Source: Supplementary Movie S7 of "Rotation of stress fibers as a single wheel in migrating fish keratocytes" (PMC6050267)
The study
The authors culture keratocytes, the crawling wound-healing cells of fish skin, from scales of a Central American cichlid (Theraps nicaraguense). They record the actin cytoskeleton in three dimensions to ask how it is arranged and how it behaves during migration. A keratocyte has a thin frontal lamellipodium and a thicker rear cell body.

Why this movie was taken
It shows a live keratocyte treated with blebbistatin, an inhibitor of myosin II ATPase (about 50 µM, from 30 min before use and kept in the medium), for comparison with untreated cells. The single grey channel is Alexa phalloidin, introduced by electroporation, which labels filamentous actin. Each frame is a 3D reconstruction from a confocal stack (about 40 sections, 0.5 µm apart, 56 ms each). Stacks were repeated every 10 s; playback is 150 times real time. One panel, with no clock or scale bar visible in the frames supplied; the identity of the bright spots is not stated.

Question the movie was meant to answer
How does the actin-labelled cell body behave during migration when myosin II is inhibited?

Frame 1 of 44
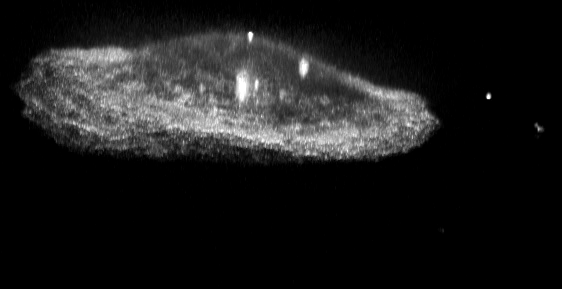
This is a fish keratocyte, a crawling epidermal cell that closes skin wounds. Normally, actin polymerization at the leading edge pushes the thin lamellipodium forward while myosin II contracts actin at the rear and sides. Keratocyte stress fibres, known from other work, lie mostly across the direction of travel around the thick cell body, which holds the nucleus. Blebbistatin holds myosin II in a weakly actin-binding state, so it should remove most active contraction while leaving polymerization able to push. The experiment asks what the body's actin does during migration without that pull.

The cell is spread and intact, wider from side to side than from front to back in this view. The body rises as a dome with weaker phalloidin signal, flanked by two actin-rich wings. A dense F-actin band runs across the cell in front of the body, and beyond it lies a thinner, dimmer fringe that is probably the lamellipodium, though one frame cannot establish the direction of travel. The actin looks like a grainy mesh, and I cannot pick out distinct thick cables in the body; that fits reduced contractility, but the limited resolution could also hide them. The very bright spots on or in the body may be phalloidin-rich aggregates. If they stay attached to the body, they could reveal whether it turns or is simply carried along.

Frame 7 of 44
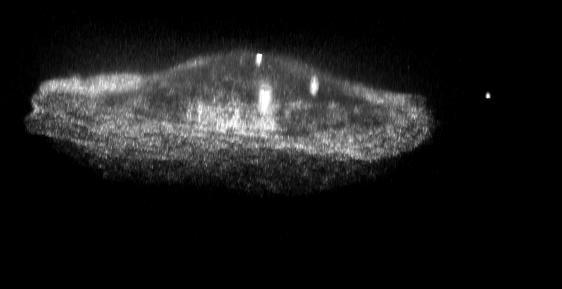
The cell keeps crawling with myosin II inhibited. Its thin fringe advances steadily for about 60 s past a bright speck that stays put outside the cell, which confirms that the fringe is the lamellipodium. Actin polymerization probably drives this advance. The body follows, and the rear of one wing moves forward slowly, then faster, while its outer tip draws in, narrowing the cell slightly. Rear release without full contractility could come from front-driven membrane tension and weakening adhesions, though residual myosin activity is possible.

F-actin builds up gradually at the front foot of the body, perhaps where lamellipodial network compacts or disassembles more slowly; a change in body shape could also concentrate signal there. It remains grainy rather than gathering into obvious cables.

The bright spots travel with the body but not by equal amounts: the largest drifts further sideways than the others. Some internal movement or turning is therefore possible, but no clear rolling is established, because this projection mixes height with forward position.

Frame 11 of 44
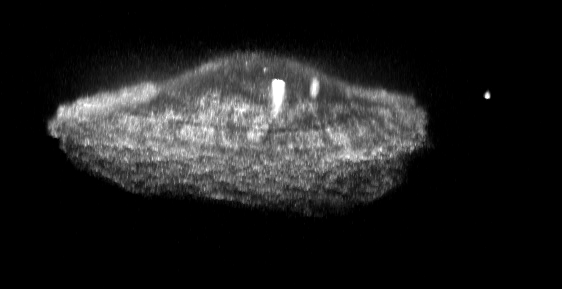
Polymerization keeps extending the lamellipodium under myosin inhibition, while one wing retracts. The leading edge advances throughout these 40 s relative to the fixed speck outside the cell. The opposite wing's tip hardly moves, but the retracting wing's tip draws inward faster and faster, so the cell narrows and grows longer from front to back. Adhesions probably give way under front-driven membrane tension, although residual contractility could help. The dome's crest barely advances, which suggests that the body lags, but added height could mask forward travel in this view.

F-actin mesh spreads from the front foot along the body's width and partway up its front face, probably through network rearrangement or a change in body shape. Distinct thick cables still do not appear.

The largest spot shifts steadily away from the retracting wing, its neighbour hardly moves, and the fading uppermost spot moves forward. Their changing spacing argues against rigid carriage of all the spots, but this pattern does not establish rolling; internal flow or deformation could produce it.

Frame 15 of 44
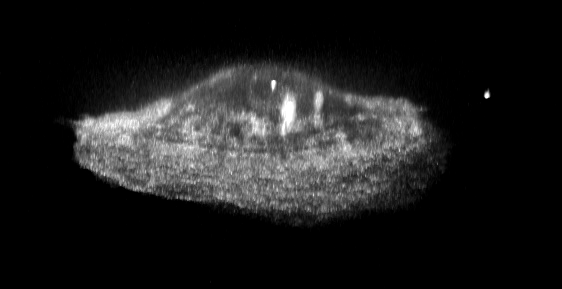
The cell is now turning as well as crawling. The retracting wing keeps drawing inward and its tip becomes blunt, ending with a faint strand behind it that is probably a retraction fibre still stuck to the substrate. The lamellipodium barely advances beside that wing, but pushes forward at the centre and spreads a thin F-actin fringe outward past the opposite wing. Polymerization is therefore probably uneven along the edge, and steering persists with myosin inhibited.

The body's crest, which earlier seemed to lag, now moves forward about as far as the central leading edge, so the body is keeping up, although a falling crest would look similar.

F-actin becomes more even from band to lamellipodium, while the mesh on the body's front breaks into patches, suggesting reorganization rather than assembly of thick cables.

All three bright spots move forward and toward the spreading side, the largest shifting sideways most. This looks mainly like carriage with the body, with some internal deformation; rolling remains unproven.

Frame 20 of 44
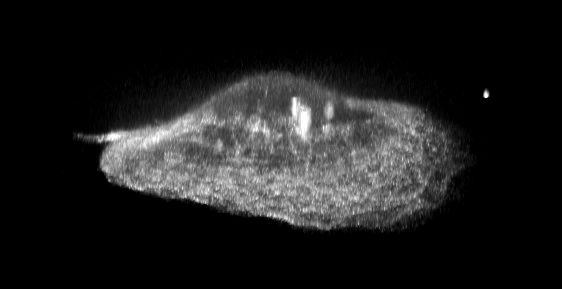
The cell now crawls largely sideways, by extending one side and letting go of the other. Its overall width hardly changes: the retracting wing draws inward about as far as the opposite lamellipodium spreads outward. The front barely advances beside the retracting wing or at the centre, so polymerization probably wins mainly on the spreading side, where F-actin mesh fills the formerly dim fringe.

The faint strand grows into a bright, F-actin-rich retraction fibre. Its outer end slides inward more slowly than the wing, so the fibre lengthens, as expected if a lingering adhesion drags and partly slips. The wing's rear margin narrows into a dense band continuous with the fibre; passive stretching could align this actin, though residual myosin cannot be excluded.

The crest and two larger spots move forward similarly. The small upper spot moves farther and merges in projection with the largest, but another speck appears beside them, blurring its identity. Carriage with deformation still fits better than proven rolling.

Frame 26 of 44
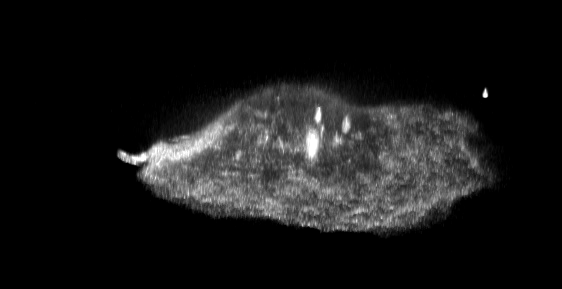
The keratocyte keeps shifting sideways, but its retraction fibre has now largely let go. The fibre first stretches as the wing draws in steadily; then its outer end accelerates, outpaces the wing, and the fibre shortens, thickens and curls. Its adhesion has probably slipped or failed, so elastic recoil could reel it in without myosin, though residual activity is possible. F-actin at the wing's rear margin concentrates into a thicker, rougher band, as expected if network and membrane crowd together faster than they disassemble.

The central front has stopped while the crest keeps coming forward, so the body closes on a stalled edge. The spreading side advances less than the wing retracts, so the cell narrows slightly. An oblique F-actin ridge appears near its outer margin, perhaps a fold or ruffle.

The upper spot passes the largest spot, moving more than twice as far sideways, while the largest moves about twice as far forward and separates from it; the outermost spot also outpaces the largest sideways. This weakens simple carriage and suggests shear or deformation inside the body. One turning motion could explain the crossing, but the unequal spacing changes do not fit rigid rolling well.

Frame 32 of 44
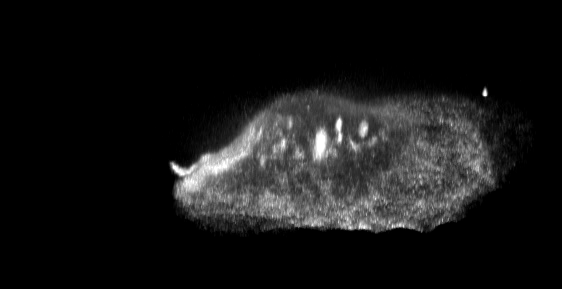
The keratocyte completes its release on one side and renews protrusion on the other. The retraction fibre's outer end keeps outpacing the wing, leaving only a short, upturned hook against it, which supports lost adhesion and passive reeling-in, without excluding residual myosin. F-actin stays dense along the wing's rear margin.

On the spreading side, the actin-rich ridge stays almost still relative to the fixed speck. From about 290 s, a thin, dim F-actin fringe spreads outward beyond it, so the ridge probably marks a stalled edge from which polymerization pushes out a new lamellipodium. The front beside the retracting wing also advances, behind a similar dim fringe, while the central front still does not move. Protrusion is therefore restarting at the two sides first.

The largest spot keeps lagging inside the body. The two upper spots and the F-actin patches nearer the retracting wing shift sideways about two to three times as far, and a tiny speck just under the crest shifts more than three times as far. Internal shear or partial turning would fit, but patches low in the view outrun that spot as well as the speck near the crest, so it may simply be held back, for example near the substrate. Its height is unknown and rolling remains unproven.

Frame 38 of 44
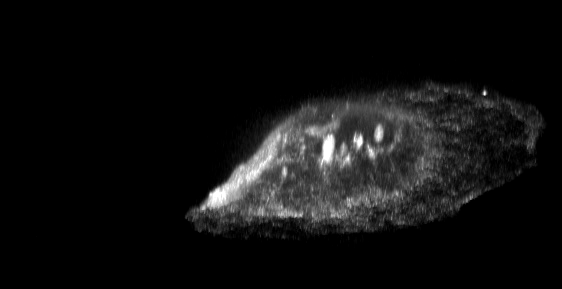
The keratocyte finishes taking in its retraction fibre and settles as a broad sheet on its spreading side, while the body keeps shifting that way. Within about 20-30 s the hook shrinks into a dense F-actin clump at the wing's rear margin, which keeps sliding inward and forward. A dimmer fringe in front of it nearly holds its place, so the rear releases without the whole wing collapsing.

On the opposite side, the actin-rich ridge dissolves as the new lamellipodium extends, supporting a temporarily stalled edge. Protrusion then slows there and F-actin gathers along the margin, perhaps in a ruffle. The sheet's rear edge also rises past the speck, by spreading or lifting.

Inside the body, an F-actin-poor oval becomes distinct below the crest, bounded by a curved F-actin rim toward the spreading side. It may be the nucleus or another organelle that excludes actin, now covered by less F-actin. Behind it, F-actin condenses into a short streak that moves, like the patches nearer the retracting wing, about three times as far sideways as the largest spot. Because a patch lower in the view also closes on that spot, compression from the retracting side fits as well as turning. Internal rearrangement clearly continues with myosin inhibited, but rolling remains unproven.

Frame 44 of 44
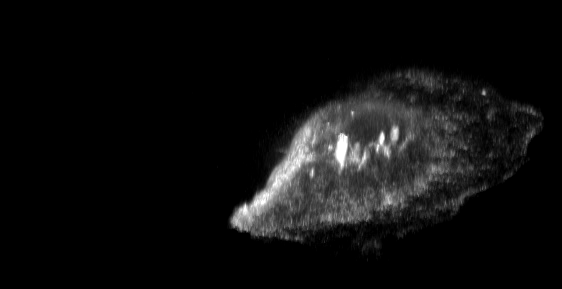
The keratocyte now shortens sideways: its retracting wing collapses inward while the opposite lamellipodium stalls. The fringe ahead of the wing, which earlier held its place, hardly moves for 20 s and then draws in faster and faster, so its release was delayed, not avoided. Its F-actin thickens and the sharp step to the front band fades, probably as network and membrane pile up faster than they disassemble. The far sheet narrows toward a point, but its rear edge rises further behind the body by spreading or lifting. Ahead of the long-stalled central front a dim F-actin fringe widens, and at the end a faint patch appears still farther out, probably renewed but weak protrusion.

Inside the body, the patch nearest the retracting wing shifts about twice as far as the largest spot, while the outermost spot now nearly matches it, and the F-actin streak shortens and disappears. The F-actin-poor oval persists and travels with the body, its rim intact. This favours compression with carriage, though the middle spot's larger shift shows uneven deformation.

With myosin inhibited, the cell still crawls, steers and remodels its body actin; these frames show no sustained rolling, but cannot exclude partial turning.

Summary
The keratocyte crawls by combining protrusion at its edge, probably driven by actin polymerization, with adhesion release elsewhere, for the whole movie (about 430 s) in blebbistatin. From 0 to 100 s the lamellipodium advances past a fixed speck while one wing begins to retract. By about 150 s the central front stops and stays nearly fixed for some 200 s, while the opposite side spreads, so the cell moves largely sideways and the body closes on the stalled front. The retracting wing draws out an F-actin-rich retraction fibre, whose outer end accelerates by about 250 s, is a short hook at 310 s and a clump by about 340 s. Front-driven membrane tension and elastic recoil could explain this; residual myosin is possible. The spreading edge stalls at an actin-rich ridge, then renews its lamellipodium from about 290 s. By 430 s the wing collapses inward and the far sheet tapers, leaving the cell about a quarter narrower than at the start. The body's actin remains a changing patchwork of mesh and spots without obvious thick cables.

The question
With myosin II inhibited, the body is carried along with the cell and its actin deforms unevenly; I see no sustained rolling. In frames 1–20 the two larger spots travel forward about as far as the crest; only the small upper spot gains on it, as partial turning would predict, but it fades in frame 11 and merges in frame 20. In frames 26–44 the largest spot lags, while other spots, a speck under the crest and patches low in the view shift roughly twice as far sideways. That fits shear and compression better than rolling, though projection hides height. The study's untreated cell (Movies S2 and S3) looks different: thick F-actin cables run from wing to wing, and in sections a dorsal cable advances over the body by roughly 60° in about two minutes while a rear cable climbs. A review by an author working on these cells says low-dose blebbistatin disassembles stress fibres and bodies without them do not rotate (PMC12582641); it may rest on this same work. One treated cell supports that, but does not prove it.

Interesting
First, the fibre and rear margin concentrate F-actin as the wing retracts (frames 15–44). Passive crowding and stretching may suffice. A similar clump forms at a collapsing wing in the study's untreated cell with a cut front (Movie S6), so it is not special to the drug. Light below 500 nm degrades blebbistatin (PMC4886532), so residual contraction matters if such light was used. Imaging myosin light-chain phosphorylation, measuring traction forces and severing the fibre with a laser would separate recoil from contraction.

Second, the spreading edge pauses at a ridge, then protrudes beyond it (frames 26–38), after the fibre speeds up. In a keratocyte model, membrane tension equilibrates around the cell and slows polymerization (PMC3086868), so release by the opposite wing might permit this restart. The pause is fairly clear, the link speculative. Cutting the fibre early should advance renewal if release triggers it; a membrane-tension probe would help.

Third, the gap between the largest and outermost spots shrinks until frame 20, then widens, and an F-actin-poor oval with an actin rim becomes distinct beside them from about frame 34. The network may be deforming around the nucleus, a guess. The spots could be phalloidin aggregates or, since blebbistatin precipitates fluoresce and stick to surfaces (PMC4886532), drug particles; similar spots in untreated cells favour the former. A nuclear dye and 3D tracking would test this.

